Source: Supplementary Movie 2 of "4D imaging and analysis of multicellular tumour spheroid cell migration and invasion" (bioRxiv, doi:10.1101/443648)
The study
The authors grow human glioblastoma (U87-MG) cells as three-dimensional spheroids, embed them in matrix, film them live by lightsheet microscopy and track the nuclei in 3D. They use this to measure cell movement within the spheroid and in the surrounding matrix, and to test drugs.

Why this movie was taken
It is the cilengitide condition of the drug tests. Cilengitide is an inhibitor of the integrins αvβ3 and αvβ5. A 3-day-old spheroid, about 300 µm across at the start, was embedded in 50% Matrigel and 50% growth medium with 2 µM cilengitide. All cells express the histone marker H2B-mRFP, so the bright spots (greyscale) are nuclei; the matrix and cell bodies are not labelled. There is a single panel: a maximum intensity projection of the z-stack (z-step 1.66 µm). Stacks were taken every 3 min for up to 24 h; the printed clock shows hours, from 0 h to 23 h. Scale bar 100 µm.

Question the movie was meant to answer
How do the cells of a spheroid treated with cilengitide behave over about a day, within the spheroid and in the surrounding matrix?

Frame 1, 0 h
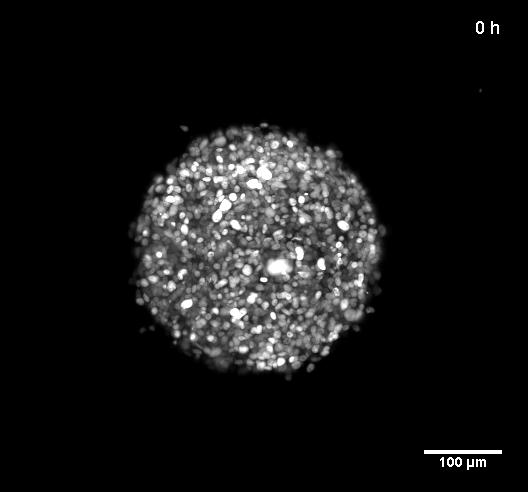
The U87-MG glioblastoma cells are packed into a compact ball, held by cell-cell adhesion and probably by matrix they have laid down themselves, and have not yet begun to invade. Around them is Matrigel, rich in laminin and collagen IV, unlabelled here. Glioblastoma cells normally leave such a spheroid by extending protrusions, gripping matrix through integrins, pulling with actomyosin and squeezing the nucleus through the mesh. Cilengitide occupies the RGD-binding site of αvβ3 and αvβ5, so the experiment asks how much cell movement, inside the ball and outward, depends on those receptors. Laminin-binding β1 integrins such as α3β1 and α6β1 are not its main targets and could still support traction; weakened adhesion might also loosen the spheroid itself.

At 0 h H2B-mRFP shows hundreds of closely packed nuclei in a nearly round mass about 310 µm across, with no radial streams. A few nuclei sit just off the edge, probably cells loosely attached or shed during embedding rather than early invaders. The brightest, largest nuclei may carry more reporter or more DNA, and some bright spots may be condensed mitotic or dying chromatin, or nuclei overlapping in the projection; one frame cannot separate these.

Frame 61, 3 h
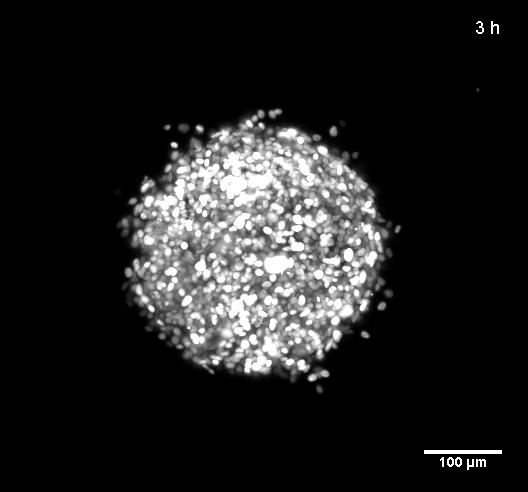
Cells at the spheroid surface have begun to move out into the Matrigel despite cilengitide, so early exit does not require full αvβ3/αvβ5 function, if the drug has penetrated and is acting. Their nuclei appear beyond the rim within the first hour and become more numerous, singly and in short files of a few cells, reaching about 20-40 µm from the edge by 3 h. Following nuclei may be using a path opened by a leader, and β1 integrins gripping laminin probably supply traction, though neither is visible here. One nucleus off the upper edge seems to move outward, then stall, so not all the early outliers were passively shed cells.

Inside, bright nuclei shift and change neighbours while the ball keeps its size, pointing to local rearrangement rather than collapse. The largest bright body stays put, perhaps a non-motile giant cell or a clump. The general H2B-mRFP brightening need not mean division.

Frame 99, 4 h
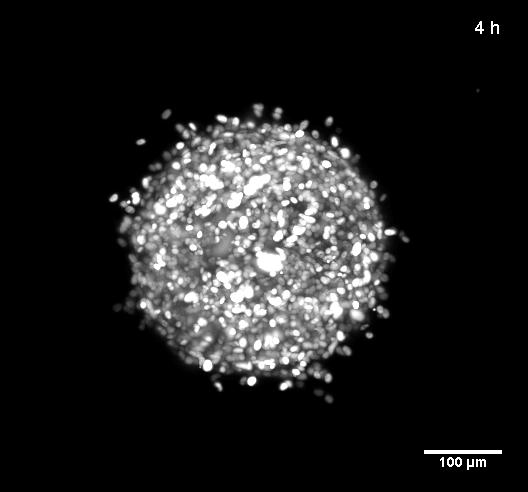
Invasion is advancing by ones and twos around most of the surface, while the spheroid keeps its size and shape. The farthest nuclei now lie about 50 µm beyond the rim, against 20-40 µm at 3 h. At the lower right and right edges, nuclei travel in pairs, fitting a leader and follower sharing a path. Movement is intermittent: an upper-left outlier goes outward, then almost stops, as expected if the cell must renew its grip or squeeze its nucleus through the mesh. Cilengitide therefore has not stopped traction, though without a control, slowing cannot be judged.

Within the ball, bright nuclei right of centre gather into a curved, end-to-end file and another file above persists while changing shape. These cells probably crawl along one another or shared tracks, although the projection could align cells at different depths. The large bright body drifts only slightly.

H2B-mRFP brightness fell and rebounded across the whole spheroid, so the earlier brightening was probably acquisition or display scaling rather than biology.

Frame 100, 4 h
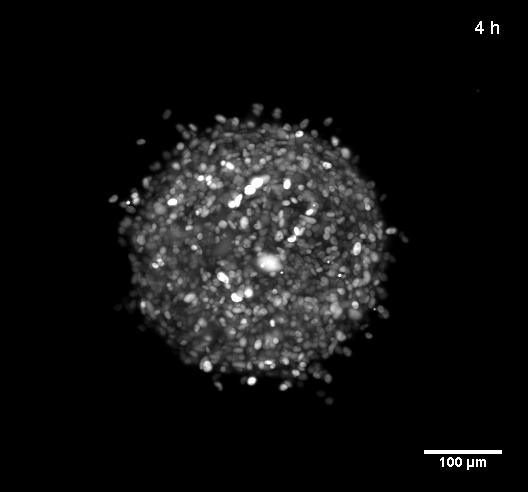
The spheroid has barely changed: invading cells hold their positions around the rim, and the farthest lower-right pair shifts by only a few micrometres. That fits slow, intermittent crawling over a short interval and says nothing new about cilengitide. H2B-mRFP dims everywhere at once, including in cells already in the matrix. Chromatin-bound histone is long-lived and would not vanish that fast across the population, so this is acquisition or display scaling, not death or reporter loss.

With fewer saturated nuclei, the interior is easier to read. The curved file right of centre is a looser chain of separate nuclei, one elongated and dimmer, so its apparent continuity in the last note was partly glare, and evidence for cells crawling along a shared track is weaker. The large central body is smooth and about 30 µm across, several times a typical nucleus, more like a blurred clump or dead-cell aggregate than one ordinary nucleus, though a giant cell remains possible. Scattered pinpoint spots could be condensed chromatin fragments from dying cells, or debris.

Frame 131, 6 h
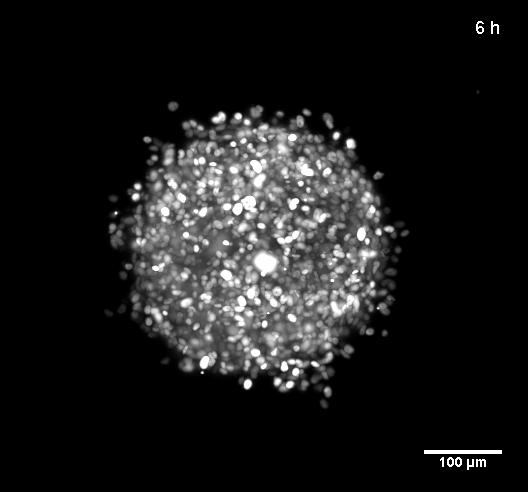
Cells keep leaving the spheroid and the invasion front goes on advancing at about the same slow pace as before, roughly 4 µm/h: nuclei become more numerous just beyond most of the rim, while the farthest remain roughly 50 µm out. At the lower left, one faint nucleus moves outward by about 10 µm. The leading nucleus at the lower right goes out by about 20 µm by mid-interval, then gives back most of it within about half an hour, so single cells reverse as well as pause even while the population gains ground. Slipping or releasing its grip, or recoil of stretched matrix, could explain this; whether partial integrin blockade contributes needs the untreated control.

Inside, nuclei mix while the ball hardly widens. The bright upper file breaks into separate groups and the curved chain right of centre disperses into short clusters, so these were temporary alignments rather than stable streams. Cell-cell contacts probably let neighbours slide past each other while holding the ball together at nearly unchanged size. The large central body shifts only a few micrometres, still favouring something non-motile. H2B-mRFP again rises and falls everywhere, which remains acquisition or display scaling.

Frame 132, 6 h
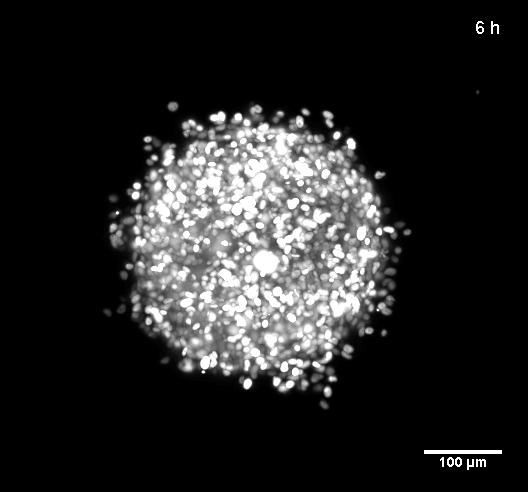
The spheroid and its invading cells hold almost still, as expected for two stacks taken only 3 min apart: at a front speed of a few micrometres per hour, the population should move by a fraction of a micrometre. This interval therefore shows neither a pause nor an advance. The lower-right leader and its follower, and the isolated upper-left nucleus, stay within a few micrometres of their places. Only small steps stand out: the outermost cell on the right moves out by a few micrometres, which could be a brief crawling burst or just a wobble of its nucleus.

Near the upper-right rim, what looked like one elongated nucleus now reads as two, one outside the other. Two overlapping cells sliding apart is likelier than a division, since two lobes could already be made out shortly before and no condensed mitotic plate was seen.

H2B-mRFP rises throughout the spheroid at once, again acquisition or display scaling. Saturation merges neighbouring nuclei, so the denser-looking interior is not evidence of proliferation or clustering, and the large central body has not moved.

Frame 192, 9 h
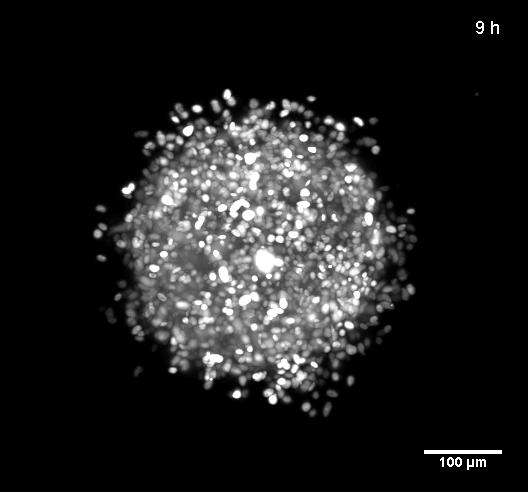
The front keeps moving: tumour cells advance into the Matrigel on every side, so the population sustains its invasion while single cells stop and start. The outermost nuclei lie about 10-30 µm beyond the front of 6 h, most at the bottom and least at the lower right, a mean gain of roughly 5-6 µm/h; the right edge gains distance as well as cells. The surface layer is loosening into a halo of separate nuclei with dark gaps between them, and the formerly isolated upper-left invader now has neighbours at similar distance. The packed core widens by only a few micrometres, so cells detach and crawl out rather than the whole ball swelling. Traction therefore persists under cilengitide, probably through β1 integrins, although the drug's effect on speed still needs the control.

Short files and pairs remain at the bottom, but no long streams have formed. Inside, nuclei keep changing neighbours around the nearly fixed central body; its new side lobe is probably an adjacent nucleus. The late, spheroid-wide H2B-mRFP dimming is acquisition or display scaling, not death.

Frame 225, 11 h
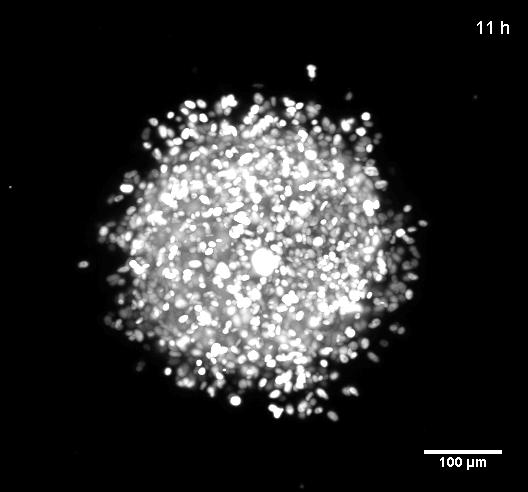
Invasion is becoming uneven: a few cells break ahead while most of the front gains only about 5-15 µm or stalls. The top leader ends about 35 µm farther out, roughly half by slow creeping and half in one late burst of about 20 µm in some 20 min. Early in the interval a second cell leaves the rim behind it and catches up, probably along the path the leader opened, and the two then surge outward together. The two-lobed shape at the top is therefore this pair, not a division. Their joint surge suits a grip that caught, or tethered matrix released under both. On the left, a lone cell goes out by about 20 µm, then stalls, while neighbours hold position or fall back. Individual traction and local matrix resistance therefore probably set the pace more than general outward pressure.

Cells spread into a looser halo, clearest at the upper left, with no long streams. The core stays compact, and its bright groups continue to form and disperse. The central body's side lobe disappears while the body stays put, supporting an adjacent nucleus. H2B-mRFP brightening everywhere is acquisition or display scaling, so denser-looking areas do not show proliferation.

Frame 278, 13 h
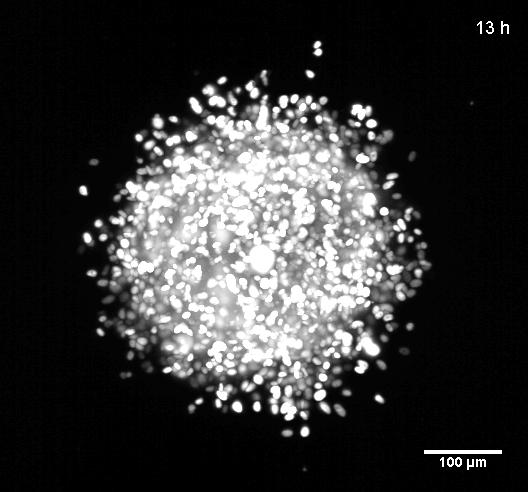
Invasion is now strongest along the top, left and bottom of the spheroid, where many tumour cells gain about 10-30 µm, while the right front barely advances. At the upper left, surface nuclei fan out singly and in short radial files with gaps between them. At the lower right, one cell moves out by about 30 µm, nearly all in the first half, then stalls.

The pair at the top first falls back together by about 13 µm, separates, then advances, the foremost jumping about 20 µm late. Their shared recoil suits two cells tethered to the same stretched matrix. Late on, a third cell leaves the rim behind them and covers about 30 µm in under half an hour, so followers probably exploit an opened track. On the left, the earlier lone leader gives back some ground, while two others lie farther out above it.

The matrix itself is now being drawn in: tiny particles far beyond the cells move straight toward the spheroid, by about 8 µm at the upper right and about 20 µm at the bottom. Motion from different sides toward one centre is not stage drift. The invaders and spheroid are probably pulling on the gel while αvβ3/αvβ5 are inhibited, although shrinkage of the gel cannot be excluded.

The core stays compact around the fixed central body, so cilengitide has produced neither obvious dispersal of the ball nor arrest.

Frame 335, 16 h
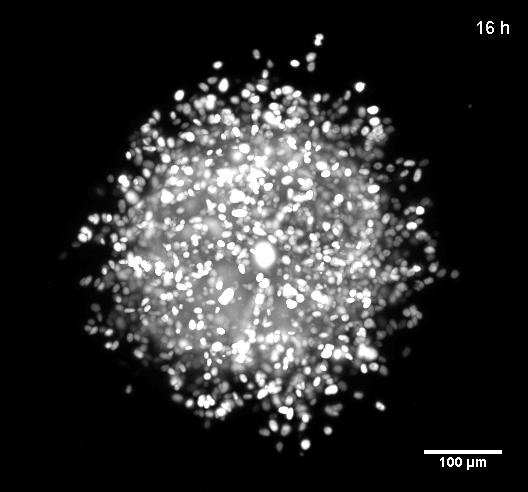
Invasion is spreading to sectors that had lagged, so the right side was paused rather than permanently blocked, while the bottom also keeps gaining. On the right, one tumour cell advances fairly steadily by about 35 µm, with others in line behind it. At the upper right, a cell goes out about 30 µm early, then slows. The top group first falls back roughly 10 µm, then pushes past its former position while more nuclei approach from behind. The lower-right leader sinks back about 10 µm, surges about 30 µm, then recoils by about 15 µm, ending slightly farther out. The two upper-left leaders both retreat about 20 µm toward the spheroid while fading, so they were drawn back, probably also shifting in depth, rather than simply leaving.

Repeated advance and recoil, with neighbours falling back together, fit cells pulling on compliant matrix and intermittently losing grip, probably using β1 integrins while αvβ3/αvβ5 are inhibited. Particles in the surrounding matrix keep creeping inward from several sides, about 4-15 µm and most where the cells are nearest, as expected if the cells are hauling the gel toward themselves. On the left, several nuclei now gather behind a faint one farther out, perhaps sharing a path.

The compact radial column near the top disperses, so it was another transient alignment. Spheroid-wide H2B-mRFP dimming makes the core look sparser, so cell loss cannot be inferred; its large body remains nearly fixed.

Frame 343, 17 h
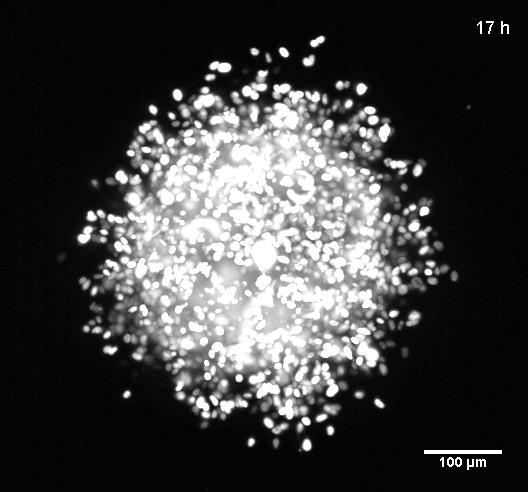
Most invading cells are stalled in this short interval, while a few make fast bursts, so cilengitide-treated cells can still generate strong traction late in the day. The clearest is at the upper left, where a tumour cell crawls out about 20-25 µm, mostly early, then slows beside a cell already in the matrix. Its nucleus is elongated along the path during the run and turns sideways on arrival, as expected if it squeezed through a gap or a track opened by its neighbour. A nucleus near the top probably moves about 20 µm obliquely, and another appears as far out at the bottom.

The leading pair at the top turns and separates slightly without net advance, showing that the two move independently. The right-hand leader holds its place and the lower-right one barely shifts back.

H2B-mRFP rises everywhere, so the crescents now prominent in the core are probably saturated, merged nuclei or out-of-focus signal rather than new structures. The central body remains fixed.

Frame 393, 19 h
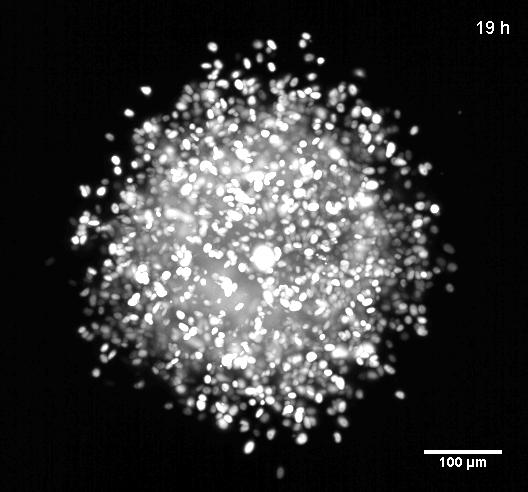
Tumour cells keep invading in separate bursts, gaining about 12 µm on average, most at the upper left. At the bottom, a faint nucleus emerges beyond its neighbours and moves out in two early steps, about 35 µm in all if it is one cell, then stalls. At the upper left, surface cells occupy new outposts roughly 20-25 µm farther out, while a faint left-hand leader gains about 15 µm mid-interval and stops. The top pair and right-hand leaders gain little.

The lower-right leader travels about 30 µm, but mostly around the spheroid and with inward and outward swings, so matrix tracks or local grip probably steer it as much as any outward cue. At the lower left, a lone cell goes out nearly 20 µm, two followers catch up with it, and it then gives most of the ground back and dims gradually; a shift in depth is likelier than death, since no fragmentation is seen.

The gel is now drawn in faster: matrix particles move toward the spheroid by about 13 µm at the upper right and nearly 20 µm at the upper left, 5-7 µm/h. Invaders therefore gain ground against a matrix moving the other way, so they travel farther through it than their outward progress shows. Traction remains available under cilengitide, probably through β1 integrins.

The core crescents break up before H2B-mRFP dims, so they were probably transient nuclear arrangements rather than simply saturation. Mixing continues around the fixed central body, and the dimming itself remains acquisition or display scaling.

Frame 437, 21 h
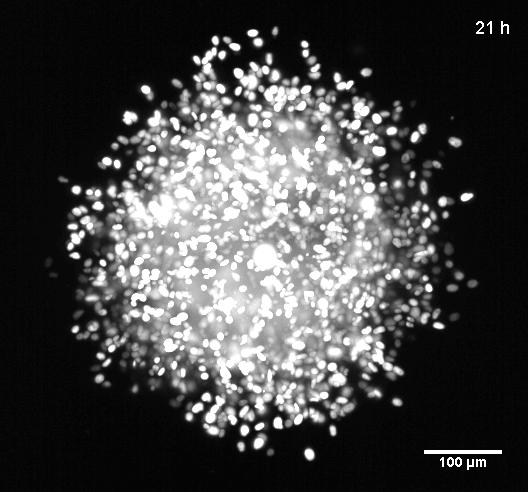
Invasion has now shifted to the right side, where several tumour cells break out at once, so cilengitide-treated cells still generate traction at 21 h. One upper-right nucleus hardly moves at first, then goes out by about 50 µm, if it is one cell throughout. A bright right-hand cell, different from the stalled leader lower on that side, creeps slowly and then accelerates to gain about 40 µm, its nucleus ending elongated along its path. Such a late run fits grip catching or the nucleus clearing a tight pore.

At the top, more nuclei reach the front; the earlier leading pair edges outward, then recoils by about 15-20 µm, with a short radial file behind. At the upper left, the leader stays put while nuclei gather around a stalled invader, probably followers, though division cannot be excluded. The faint cell at the bottom does not die or retreat: it crawls farther out, accelerates to several micrometres in a few minutes and leaves the field of view. It is then more than 310 µm from the spheroid centre, the farthest invader seen so far.

Matrix particles continue inward, by about 12 µm at the upper right and more at the upper left, so the pull on the gel persists. The central body remains fixed as nuclei rearrange around it. A bright patch left of it broadens, perhaps crowding, but H2B-mRFP also rises overall, so proliferation cannot be inferred.

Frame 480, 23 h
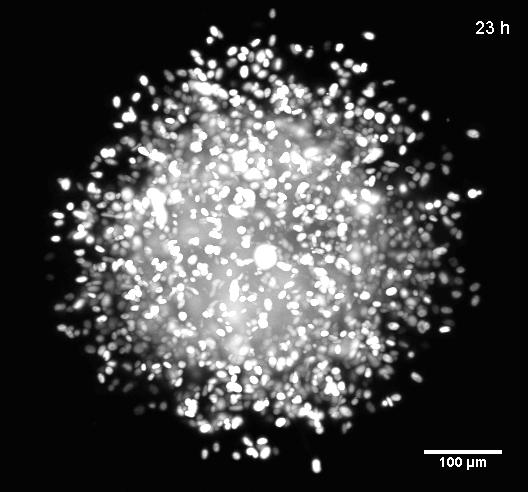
After a day in cilengitide, the tumour cells are still invading in bursts, so no arrest has set in; the front is gaining about 6 µm/h, as fast as at any time before, although this alone cannot exclude some slowing by the drug. The outermost nuclei now span roughly 540 µm. The packed core has widened too, to roughly 200 µm in radius from about 150 µm at the start, partly perhaps because it merges with the halo, but outward crawling of surface cells explains most of the spread.

The upper-right leader barely moves at first, then runs out about 20-25 µm. The right-hand leader gains about 15-20 µm, then recoils by about 10 µm as several nuclei line up behind it, perhaps sharing its path. At the upper left, one nucleus breaks from the gathered group in a fast step of about 15-20 µm and stalls, favouring passing followers over a settled cluster. Left and lower-left cells take new outposts, while at the bottom a loose group lies beyond a gap, so cells can separate from the rim.

The matrix particle at the upper right creeps in another 6 µm, about 54 µm in all since the start, so the gel has been drawn toward the spheroid over the day while cells crawled out through it.

Inside, the patch left of the fixed central body narrows to a strip, so its crowding was temporary. No widespread nuclear fragmentation is evident.

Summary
Glioblastoma cells leave a spheroid by gripping matrix, pulling with actomyosin and squeezing the nucleus through the mesh. Cilengitide blocks only part of the grip (αvβ3/αvβ5); laminin-binding β1 integrins probably supply the rest. At 0 h the cells form a compact ball about 310 µm across. Surface cells exit by 3 h, and a few reach about 50 µm by 4 h. The front advances without a population-wide pause, at about 3-7 µm/h, and forms a loose halo by 11 h. Single cells behave differently: from 11 to 23 h they advance in different sectors at different times, with bursts, stalls and recoils, singly or in short files whose followers catch up with leaders. By 23 h the outermost nuclei span about 540 µm, a mean front advance near 5 µm/h; at least one cell crawls out of the field, at about 20 h. From about 10 h, particles in the surrounding gel move straight toward the spheroid from several sides, so the matrix is drawn inward while the cells move out. Inside, nuclei exchange neighbours and form temporary alignments. The packed core also widens, from about 150 to roughly 200 µm in radius, though saturation and the merging halo blur its late boundary. Brightness changes shared by all nuclei cannot be read as growth or death.

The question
The movie shows that cells treated with 2 µM cilengitide stay motile for the whole day: they rearrange within the spheroid and invade the matrix on all sides. The frames at 0, 4, 11, 17 and 23 h show the outward spread, and the 4 and 17 h frames show temporary interior arrangements. Invasion is not abolished, and no sudden dispersal or widespread nuclear fragmentation appears. The companion movies give a rough comparison: the front gains about 85 µm in the untreated spheroid, 114 µm here and under 25 µm with 17AAG. Cilengitide therefore gives no sign of slowing invasion, in line with the authors' own title for this movie, whereas 17AAG clearly does. With one spheroid each, of different starting size, a small effect of cilengitide in either direction cannot be judged. The lack of effect contrasts with cultures on dishes, where cilengitide detaches glioma cells, in U87 depending on the matrix (PMC2648308); a laminin-rich gel may offer other grips. The movie does not show target engagement, integrin use or depth movement, and crowding limits tracking by eye.

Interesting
First, the gel moves inward. A particle at the upper right shifts about 54 µm along its radius, slowly until about 10 h and then at 3-6 µm/h; fainter ones at the upper left, left and bottom converge likewise, which rules out stage drift. U87 spheroids in collagen pull their matrix inward through collective contractility (PMC7192581), but spheroid surface tension and fluid flow in the gel can also draw it in (PMC11069407). I am confident of the motion, less of its cause. A lone bright object in the untreated movie also moves inward by about 45 µm, so contraction is probably not specific to the drug, though that object could be a cell. Beads in the gel, with and without cilengitide, β1-blocking antibody or a myosin inhibitor, would test it.

Second, leaders advance, stall and recoil, notably at the top (11-21 h), lower right (4-6 h, 13-16 h) and right (21-23 h). Neighbours sometimes surge or fall back together, which fits a shared, stretched matrix springing back rather than each cell slipping alone. The intermittency is clear; the cause is not. Beads plus an actin label would separate recoil of the gel from loss of grip.

Third, a smooth, bright body about 30 µm across persists near the centre, drifting only about 20 µm while neighbours rearrange, and looks rounder by 23 h. It could be a dead-cell aggregate, a giant cell or an embedded object. Single z-slices, membrane and viability dyes, and sectioning would distinguish these. The brief interior files (4 h) and crescents (17 h) are less certain, since different depths may align by chance; 3D tracking against randomised positions would test them.

